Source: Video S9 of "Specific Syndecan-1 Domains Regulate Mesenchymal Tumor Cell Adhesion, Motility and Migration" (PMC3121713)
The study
The authors stably transfect two human mesenchymal tumor cell lines, B6FS fibrosarcoma and STAV-AB malignant mesothelioma, with full-length syndecan-1 or truncated variants fused to EGFP, and test adhesion, chemotaxis, random movement and wound closure.

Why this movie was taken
It is the representative random movement recording of STAV-AB cells expressing 78/EGFP, a syndecan-1 lacking the extracellular domain except the four-residue juxtamembrane DRKE sequence. Other videos show the EGFP-only control and the other constructs. Cells were seeded in a glass-bottom 12-well plate, incubated 6 h at 37°C, then imaged in normal culture conditions with a 10x dry objective, every 15 min over 16 h (65 photos stated; this file has 64 frames). Single greyscale panel that looks like transmitted light; no fluorescence colour is shown, so EGFP cannot be read. No printed clock or scale bar. For the analysis, individual cells were tracked for total distance and final displacement.

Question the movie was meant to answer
How do individual cells carrying this construct move over the recording, in total path and in net displacement from their starting positions?

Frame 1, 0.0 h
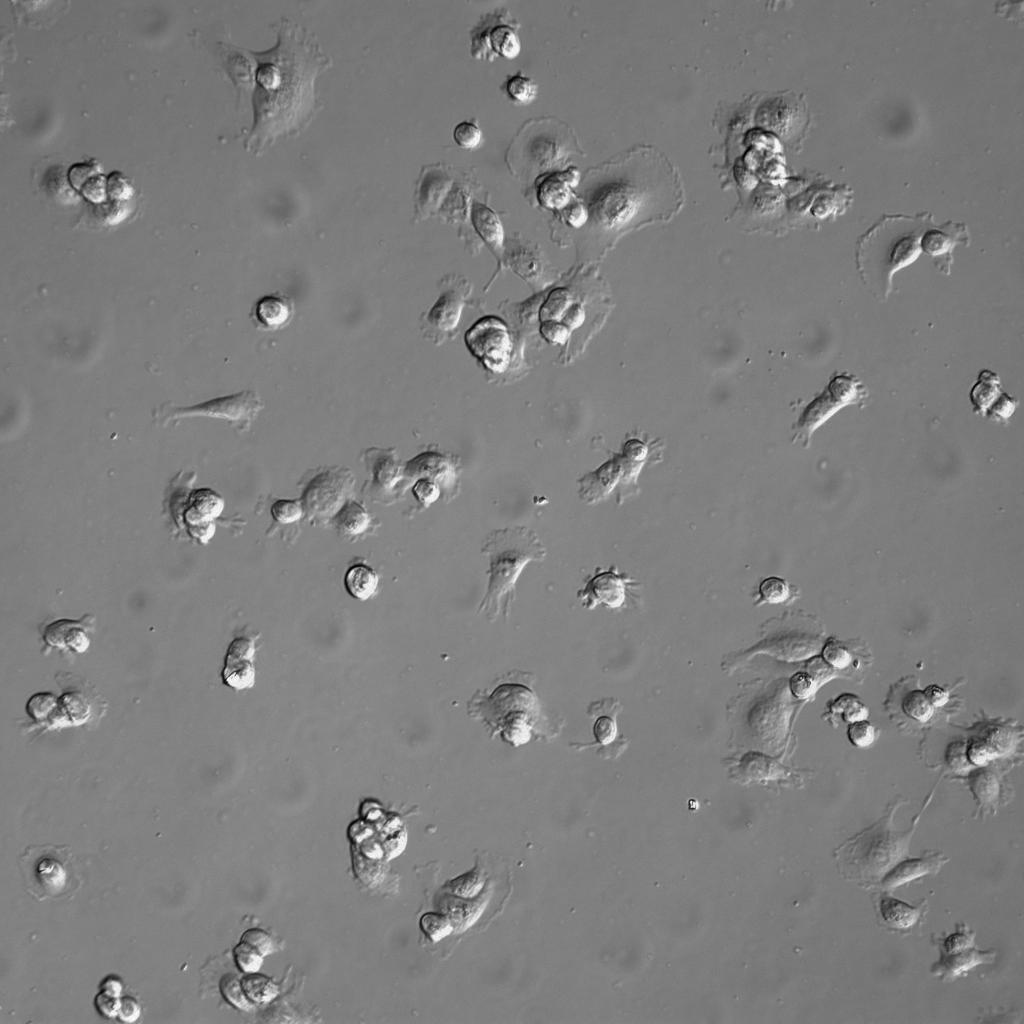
These are STAV-AB malignant mesothelioma cells, about 6 h after seeding, still converting attachment into spreading and crawling. A mesenchymal cell moves by polymerising actin into a lamellipodium, anchoring it through integrin adhesions, and pulling its rear free by myosin contraction. Syndecan-1 can tune this cycle through heparan sulfate chains on its ectodomain, which bind matrix and growth factors, and through a cytoplasmic tail that links to the cytoskeleton; in mesenchymal tumour cells its effects can be stimulatory or inhibitory (PMC3867677). The 78/EGFP construct keeps the membrane and tail portions but almost none of the ectodomain, so it should carry no heparan sulfate; endogenous syndecan-1 may still be present. The recording asks how far such cells travel, and how much of that path becomes net displacement.

Spreading is uneven at the start. Some cells have broad, thin, ruffled-edged lamellae around a thick nuclear region, and a few are already polarised, with a fan-like front and a narrow tail. Others remain round and refractile, either alone with little spread margin or piled in clusters on top of flattened neighbours; these are probably weakly attached, dividing or dying, which one frame cannot separate. Short spiky protrusions and retraction fibres fringe many partly spread cells. Many cells touch others, so neighbours may constrain their paths, while open substrate leaves room to roam.

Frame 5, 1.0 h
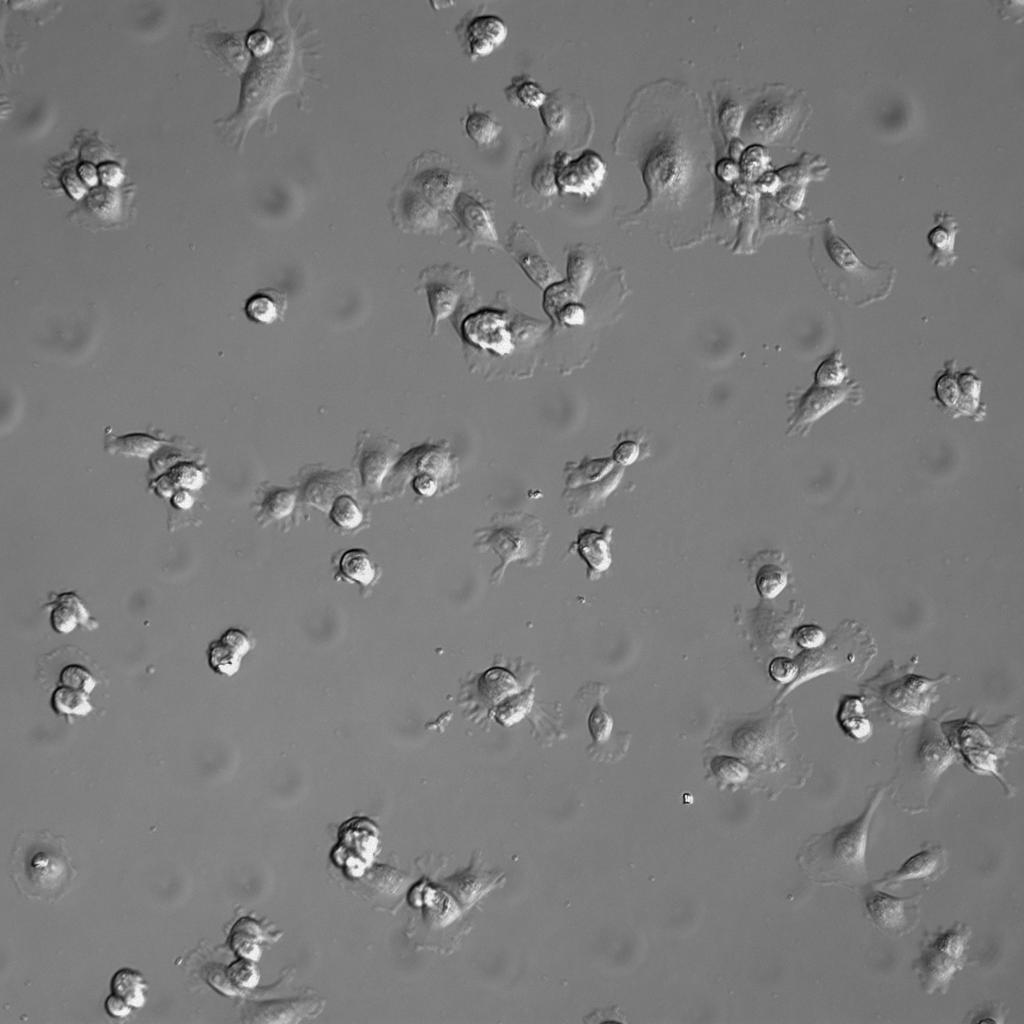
Over this hour, attached cells crawl and repeatedly reset their front, so path length builds faster than displacement. The isolated spindle cell on the left flank begins with a broad, ruffled end pointing toward the neighbouring chain and a narrow end pointing the other way. At 0.3 h both ends are spread; by 0.5 h the narrow end has become a broad lamella and the old front has shrunk to a long, thin tail. That lamella then swings toward the cluster beside it, and by 1.0 h the tail has shortened and the cell touches the cluster. Its front-back axis has therefore reversed through a brief two-fronted state, probably by shifting Rac-driven actin assembly and Rho/myosin contraction to opposite ends.

The crescent-shaped cell separates from its rounded partner by 0.5 h, then swings its lamella around as it moves off. A large fan-shaped cell spreads until its edge meets the neighbouring cluster. Cells in that cluster extend outward, and a few rounded singles flatten, which favours delayed spreading over death for those cells. Others stay refractile and nearly in place. Debris drifts slightly, so very small shifts are not migration.

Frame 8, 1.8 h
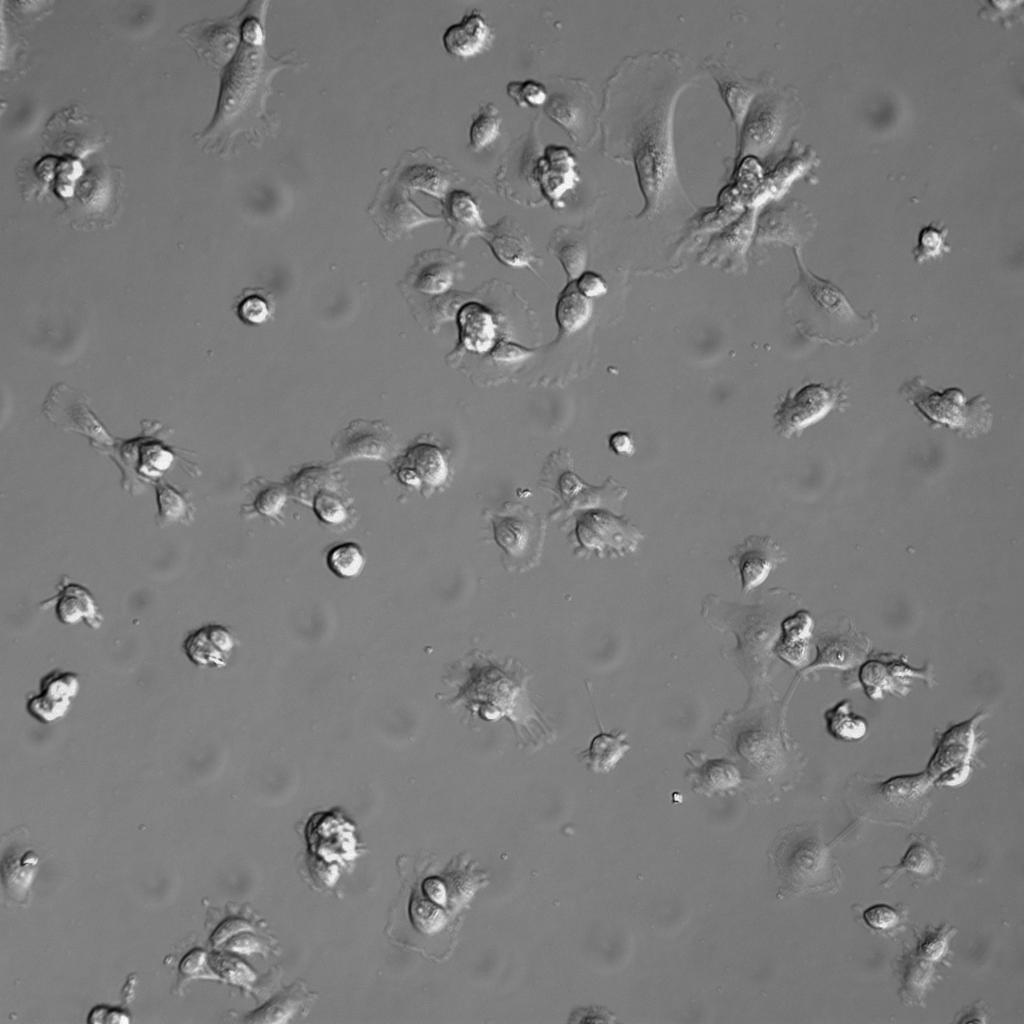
Cells that were crowded together are now pulling apart, but their rears release more slowly than their fronts advance. In the cluster on the left flank, one spindle cell crawls outward behind a broad lamella while its thin tail still joins the group, and another emerges on the far side. The crescent-shaped cell also advances with its tail linked to the large cluster. The fan-shaped cell draws its flank into a smooth concave arc, opening a gap beside that cluster; actomyosin tension between remaining adhesions probably shapes this edge, perhaps as contact inhibition.

A small bipolar cell collapses one end by 1.8 h, leaving a long retraction fibre. Adhesion is reversible: one refractile cell flattens beside its neighbours, while others lose their margins and round up. No division is visible among these, so mitotic rounding and detachment remain unresolved. Stationary cells and debris share a small shift, so only larger movements indicate migration.

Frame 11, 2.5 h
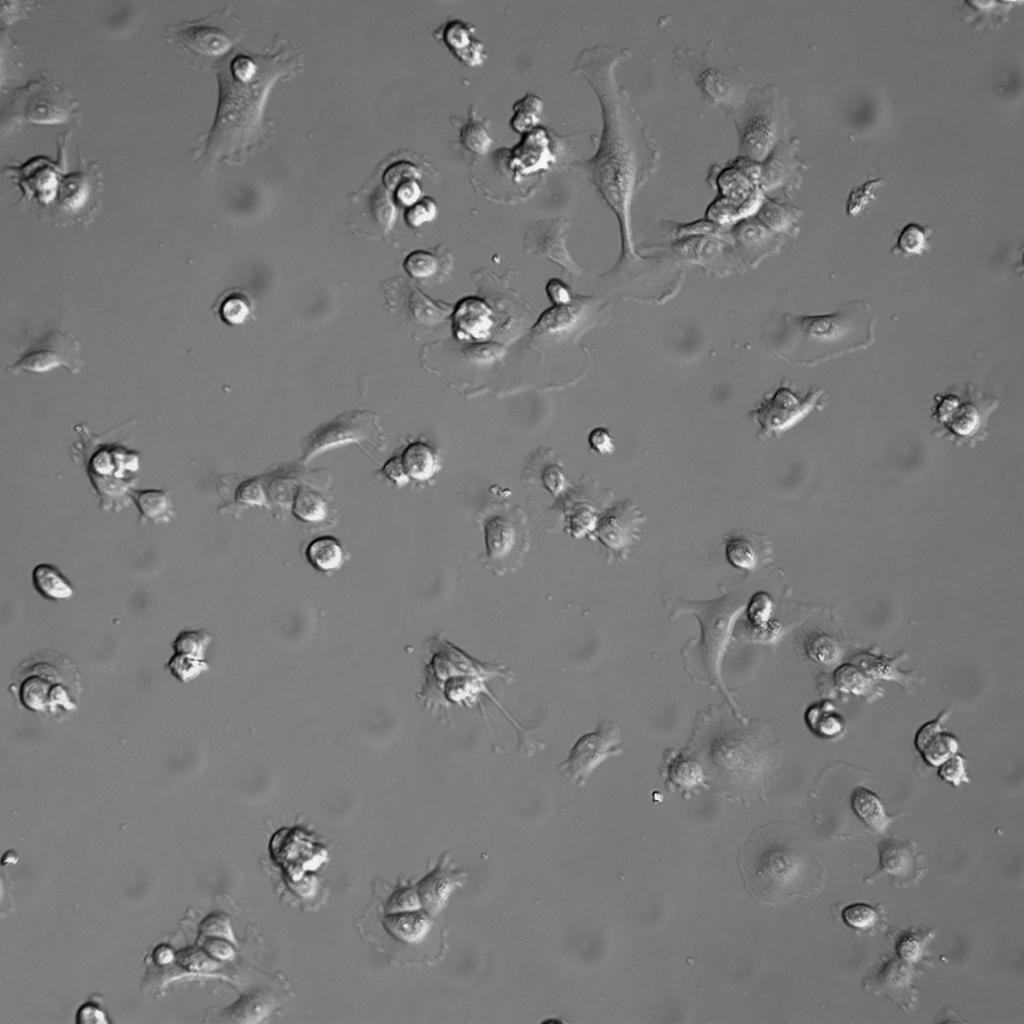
Tethered rears now let go, turning earlier protrusion into real movement. The spindle cell on the left flank loses its tail by 2.0 h, briefly shortens, then respreads farther from its group. The crescent-shaped cell drops its link to the large cluster and broadens into a wide lamella, redirecting its crawl. Release is probably myosin pulling against weakening adhesions.

The fan-shaped cell narrows into a bipolar body with a long tail, then extends a fresh ruffled margin into the gap it had opened. That weakens the contact-inhibition idea: its concave edge did not become a lasting rear. The collapsed bipolar cell likewise loses its retraction fibre and respreads at both ends.

In the chain of cells left of the fan, the outermost cell pulls back between 2.0 and 2.3 h and rounds against its neighbours. One rounded body looks two-lobed at 2.5 h, which could be division, blebbing or overlap. The whole field also shifts sideways, so tracks need that subtracted.

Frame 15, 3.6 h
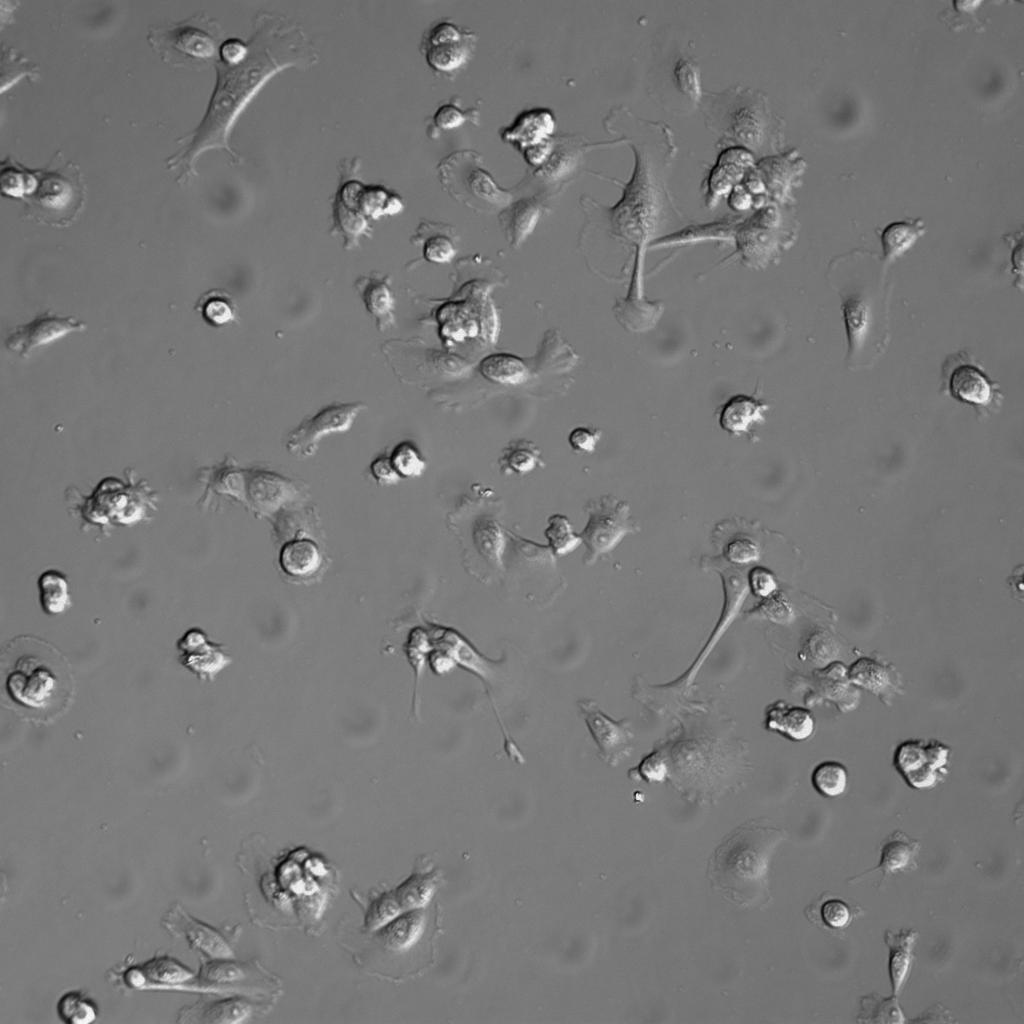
Cells are converting contraction into movement of the cell body, often after a shared contact gives way. By 2.8 h the thin sheet linking the central group to the large bipolar cell beside the big cluster has parted; both sides pull back, and a small flat cell tethered there contracts, then respreads and crawls away. The bipolar cell withdraws its long upper arm by 3.0 h, while its opposite process ends in a small lamella. Its nucleus moves toward that process by more than the field drift, so my earlier "tail" was not simply a rear; opposing protrusions probably compete. While both ends are still anchored, ruffles on its flank at 3.0 to 3.3 h grow by 3.6 h into a thin sheet beside the stalk, a third direction of protrusion.

On the right, a broad cell narrows and turns by 3.0 h, while a nearby rounded cell later spreads and polarises. Spreading still reverses: an elongated cell lower on that side becomes a smooth sphere by 3.3 h, and a small chain cell detaches and rounds by 3.6 h. Neither visibly divides, so mitotic entry and adhesion loss both remain possible.

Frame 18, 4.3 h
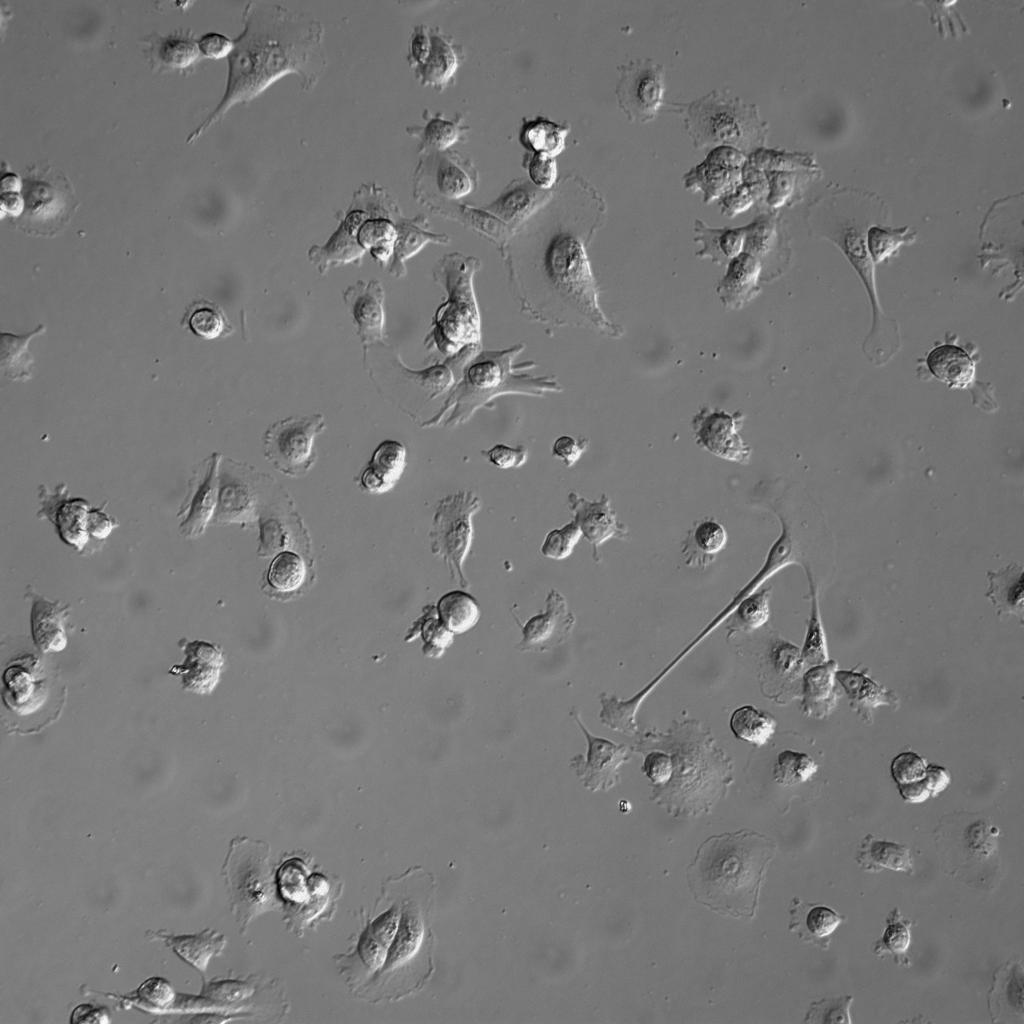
Cells are resolving competing protrusions in two opposite ways: collapse and re-aiming, or prolonged stretching. Beside the big cluster, the large bipolar cell's flank sheet widens to both sides of its stalk by 3.8 h, as the neighbour's process withdraws, and only then do both of its arms draw in, by 4.1 h. By 4.3 h it has a broad flank lamella meeting the central group and a short tail on the far side. Neither opposing arm won: the crosswise front rose first and the end adhesions failed afterwards. The new front may have drawn actin assembly or membrane away from the ends, with Rac activity shifting to the flank, though nothing here reports Rac. The re-contact suggests that its earlier separation left no lasting repulsion.

By contrast, the long cell near the big flat-lying cell stretches further, its body and its spread foot moving apart, so neither end has yielded and the strain is probably stored.

In the small tethered cluster, a long process retracts and a smooth sphere stands out by 4.1 h, possibly mitotic rounding. The smooth round cell at right, a sphere for about half an hour, splits into two equal lobes at 3.8 h, as in cleavage, then closes into one irregular body, so division is likely but not yet shown.

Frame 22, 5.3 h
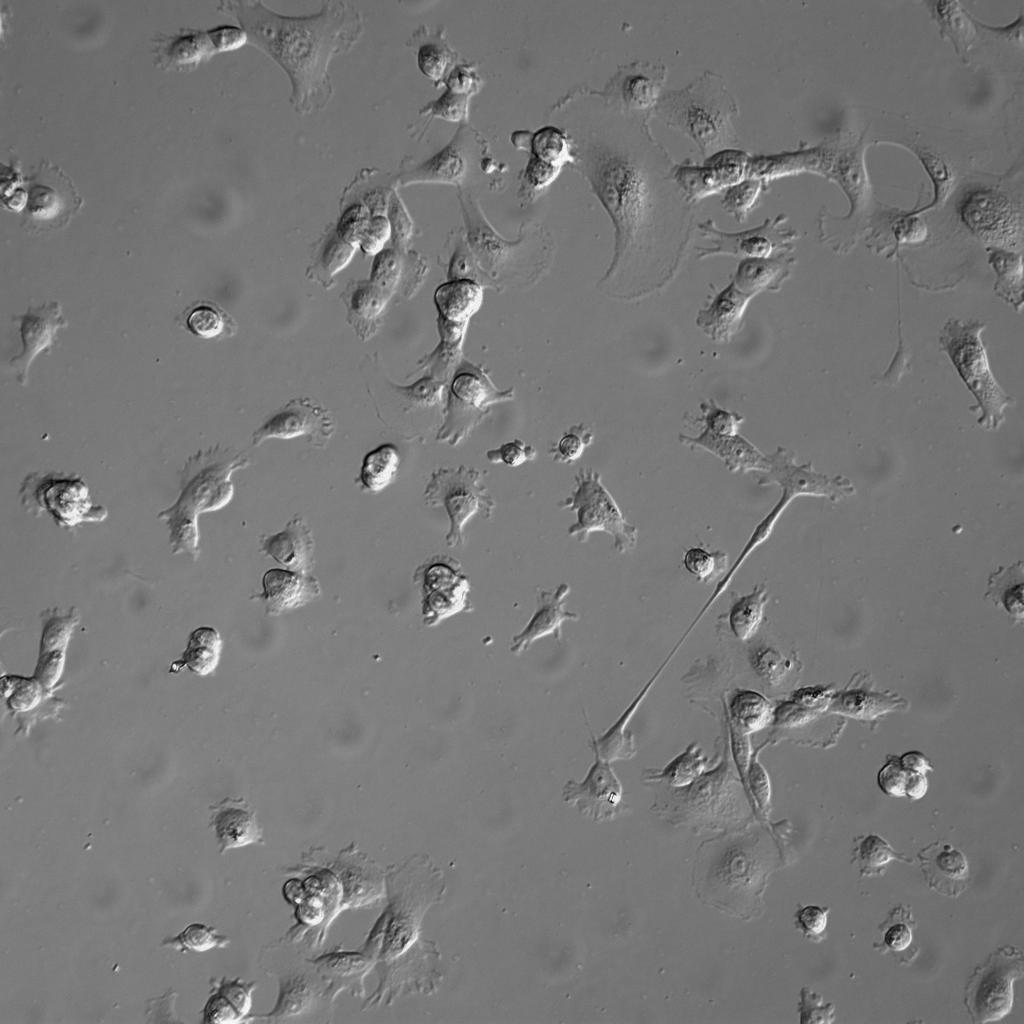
Cells are breaking symmetry again after contact, and each redirection moves the cell body. The large cell between the central group and the big cluster resorbs its short tail by 4.8 h, spreads a broad lamella toward the cluster, and leaves the central group. By 5.3 h its former contact side is a concave rear with a new tail, and its nucleus has shifted well beyond field drift. The front that met the group was therefore transient, weakening my claim that separation left no repulsion. Contact may have suppressed Rac there, though random repolarisation fits too. A central-group cell fans into the vacated space.

The long cell still has both ends anchored: its upper end spreads into a ruffled front and meets a neighbour while the stalk lengthens and thins, so its body advances without rear release.

The paired cells near the lower edge pull apart. The right-hand cell that split into two lobes at 3.8 h becomes a flat body beside a rounded one by 4.6 h and two slender cells side by side by 5.1 h, so it has probably divided. The larger sphere of the tethered cluster instead becomes lobed by 4.8 h without clear daughters, leaving blebbing or overlap possible.

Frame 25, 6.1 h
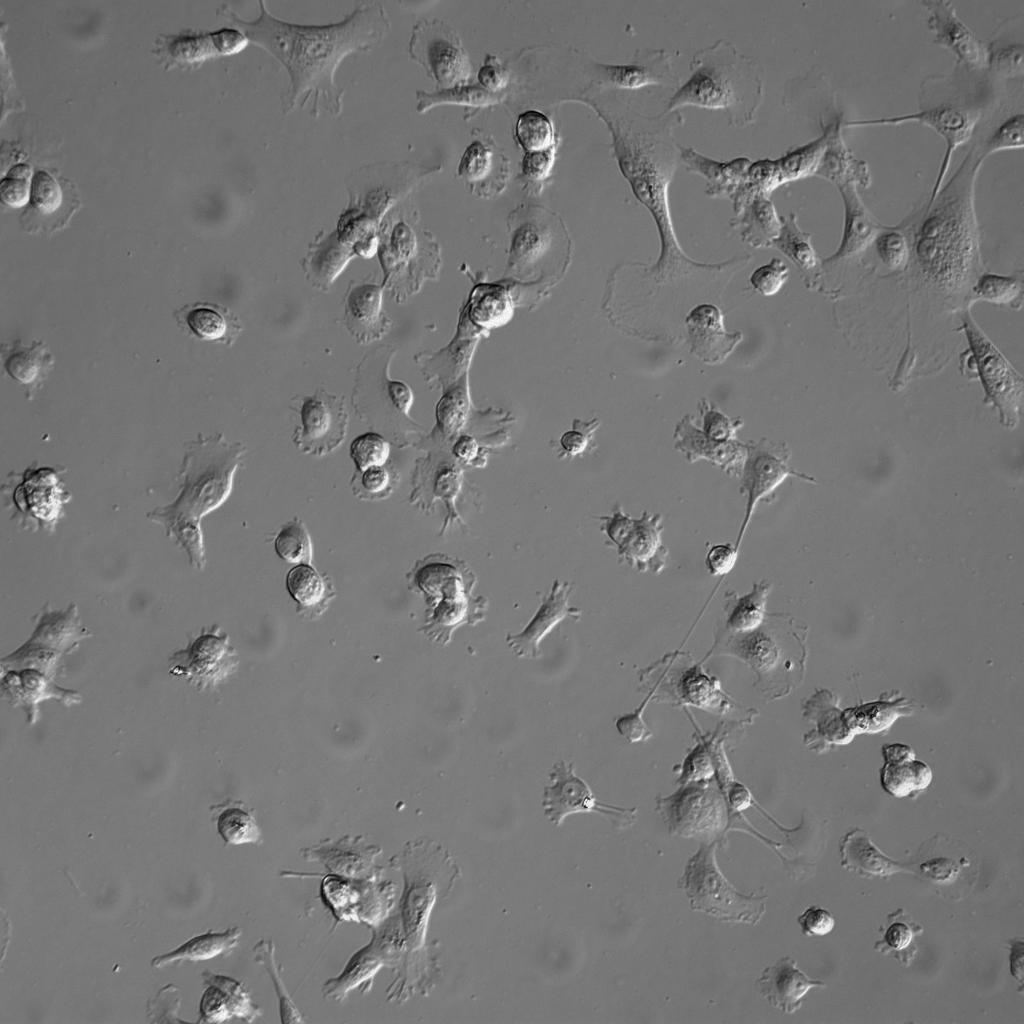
Cells are cashing in stored tension, though a released rear does not always follow at once. The long cell's foot loses its neighbour and shrinks to a knob by 5.6 h. Its thick stalk then shortens toward the front, and the swelling in it, probably the cell body, reaches the upper end by 6.1 h. The knob barely shifts after 5.6 h and a thin thread persists, so residual adhesion or drag from the cells touching the thread probably holds it.

The large cell beside the big cluster pulls in its cluster-facing lamella and narrows around its nucleus while broad sheets spread from both ends. The "tail" I called a rear at 5.3 h has become one of these fronts, and its nucleus now moves little, so this cell is again in a tug-of-war. On the cluster's far side, a very big flat cell with two nuclei, newly arrived from the right edge, crawls up and becomes tied to the outer cells by taut webs.

In the central group, one cell keeps a tail on its neighbours until 5.8 h, then separates and becomes compact by 6.1 h. Lower in that group, two singles join the chain. A refractile oval nearby resolves into two unequal bodies, which could be division or separating neighbours.

